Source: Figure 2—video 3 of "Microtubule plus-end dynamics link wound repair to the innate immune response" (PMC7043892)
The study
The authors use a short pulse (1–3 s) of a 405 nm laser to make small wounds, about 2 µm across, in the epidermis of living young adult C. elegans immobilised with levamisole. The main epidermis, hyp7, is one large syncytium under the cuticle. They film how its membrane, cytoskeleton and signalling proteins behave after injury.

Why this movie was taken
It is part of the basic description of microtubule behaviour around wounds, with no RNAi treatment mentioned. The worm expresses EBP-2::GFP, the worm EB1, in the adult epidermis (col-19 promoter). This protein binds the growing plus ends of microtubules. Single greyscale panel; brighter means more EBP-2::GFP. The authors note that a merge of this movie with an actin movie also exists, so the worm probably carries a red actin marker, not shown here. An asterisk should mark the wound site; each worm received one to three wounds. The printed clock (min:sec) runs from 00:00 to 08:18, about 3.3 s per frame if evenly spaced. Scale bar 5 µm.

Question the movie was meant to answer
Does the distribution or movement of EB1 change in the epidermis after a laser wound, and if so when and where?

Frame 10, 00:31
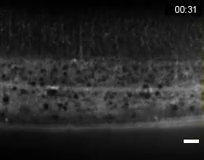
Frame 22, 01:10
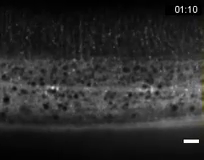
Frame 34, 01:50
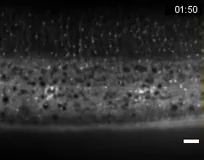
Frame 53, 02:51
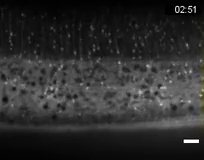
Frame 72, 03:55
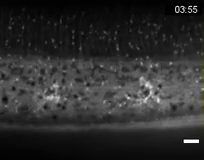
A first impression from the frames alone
Two waves of EBP-2 gathering separated by a lull shared by both wounds. Seen: EBP-2 gathers by about 00:21–00:31, nearly rings the first wound at 01:50, loosens at both wounds by 02:51, then rises much more strongly from about 03:20. Puncta over muscle remain plentiful during the lull, so defocus or general loss explains it poorly. The notes place the start of actin build-up in the companion film at about 03:00, between the two waves. Inference: an early actin-free recruitment may be replaced by an actin-organised one, or tips may be lent back to the recovering distant array. Shared timing in one cytoplasm might mean a common clock, but both wounds were made at nearly the same time.

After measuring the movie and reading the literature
Wound protein gathers twice at two wounds
At both laser wounds in one worm, a protein marking growing microtubule ends gathered by about 1 min 50 s, partly left by about 2 min 50 s, and then returned more strongly in a different pattern as actin began to build up there; the one other movie that could be tested did not repeat this.

The claim rests on two wounds in one worm. The only other EBP-2 movie that can be tested, video 5, does not show it (0 of 1). Full-depth sums, staggered wounds and actin inhibition, which the explanation needs, cannot be done with these files.

Within this worm the lull is in the pixels. Around both wounds EBP-2 climbs to about 1.4 times the distant lateral epidermis at 111 s, falls to 1.2 at 162-171 s and then rises past its first peak. None of 1,315 control discs fell and recovered like this. The withdrawal is partial, 36-38% of the early excess, mainly in the wound core and bright lateral midline; tissue 3-5 µm away hardly changes.

Field-wide focus loss and bleaching do not explain it: background, body-edge sharpness and muscle comets hold steady, and actin spots are at their sharpest during the fall. A local change of depth is harder to dismiss. The lateral line fades even far from the wounds, and the first gathering is strongest where that line crosses them. Yet the line dims while the wounds are still brightening and does not recover when they do.

In the companion film of the same recording, actin beside the wounds starts rising at 152-171 s and EBP-2 is lowest at about 170 s. The second gathering lies where actin lies; the first does not. So an early, actin-free gathering followed by an actin-associated one fits these two wounds. But the fall begins before actin rises, and EBP-2 is not lost most where actin first arrives, so actin is not shown to cause the lull. That it organises the second gathering is inference, as is calling the first signal growing tips: most of the dip is in slowly changing signal. Lending of tips to the distant array gets little support, since distant comets had largely recovered before the loss. A common clock cannot be tested with wounds of the same age.

Video 5 was filmed by confocal and its wound responds much later, so it fails to repeat the dip without cleanly refuting it. Video 6 is unusable early, and video 4 is the same worm.

The source paper, the nearest opened, reports EB1 within 2 min and actin at 2-4 min but describes no dip. Its Fig. 2C skips from 0:15 to 2:30, and its kymographs start at about 2 min and are normalised per profile. Figs. 3 and 4 were not viewed. Six searches found no equivalent, in a limited index.

Verdict: a real dip at two wounds in one worm, plausibly two-step recruitment, not shown to be general.

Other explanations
1. Local depth change (about 0.3). The lateral line also fades away from the wounds: excess 0.36 at 62 s, 0.26 at 111 s, 0.21 at 152 s; by another measure its contrast more than halves, 0.471 at 34 s to 0.198 at 166 s. The early gathering is strongest there, so a tilt or bulge could dim both. Against: the line fades while the wounds are still brightening, is level from 152 to 171 s while both wounds still lose signal, and does not recover with them. Dark vesicles near the wounds lose only 6% contrast over the lull (0.340 to 0.319). Z drift was corrected by macro in stacks of 4-6 planes, so plane choice may matter.
2. Global defocus or bleaching (about 0.03). EBP-2 body-edge sharpness is flat (7.47 at 111 s, 7.46 at 166 s), lateral actin spots are sharpest at about 152 s, and background is flat. Lateral EBP-2 texture does fall about 7%, far less than the 36-38% loss of wound excess.
3. Tips lent to the recovering distant array. Little support: muscle puncta number had recovered by about 106 s and contrast by about 121 s, before most of the loss. Not causally tested.
4. Shared cell clock against equal wound age. Cannot be separated: wounds made together, both minima about 170 s.
5. Compacted cytoplasm or autofluorescent scar (the paper reports an immediate scar) as the first wave. A static scar would not grow over 30-110 s and then fall; compaction is not excluded.

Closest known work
Nearest opened: PMC7043892 (source). Same: EBP-2 gathers at wounds within 2 min, before actin, then leads the closing actin ring. Left as new: the partial withdrawal at 111-171 s and the change of position between first and second gathering, at 2 wounds in 1 worm.
PMC7855202 (review of C. elegans wound repair, opened for EB1/EBP-2/microtubule passages): says how microtubule dynamics regulate closure remains little understood; no EB1 time course there.
PMC10036328 (Scar/WAVE in Drosophila cell wounds; abstract opening only): actin regulators at cell wounds, no EB1 lull mentioned.
PMC5053806 (Chuang et al. 2016; not opened): cited source of the reporter.
Six searches returned no two-wave EB1 gathering at a wound; the index matches titles and abstracts of open papers only, so this is weak evidence of absence.

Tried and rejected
Against the reading, in video 5 with tracking: the 9-14 and 14-19 px rings are below background until at least 660 s. The 19-25 px ring is 1.04 at 39 s, drifts to 0.81 at 263 s and passes 1 again at 491 s, a slow decline from baseline with no early peak. Tracking is uneven around 430-490 s.
Discarded: a fixed-ring measurement of video 5, whose apparent peak (1.11 at 166 s) came from the drifting asterisk; and ring values for video 6, where the automatic centre missed the hole.
Discarded: an actin-spot sharpness peak at 100 s, made by a time-limited template. Per-frame detection peaks at about 152 s and early-template spots stay flat through the lull.
Inconclusive: persistence and moving/static split did not separate comets from a static pool; dark vesicles dominate and sampling is coarse. Most of the dip is in the static part, which if anything weakens a comet reading.
Lateral texture correlates with wound signal in the fall (0.93, 0.88), which would fit a depth change, but the correlation is -0.73 to -0.95 in the rise and rebound; treated as shared trends.
In the tubulin movie signal near the wound fluctuates without a clear rise-and-fall before 3 min; one wound, no EBP-2, so neither support nor refutation.

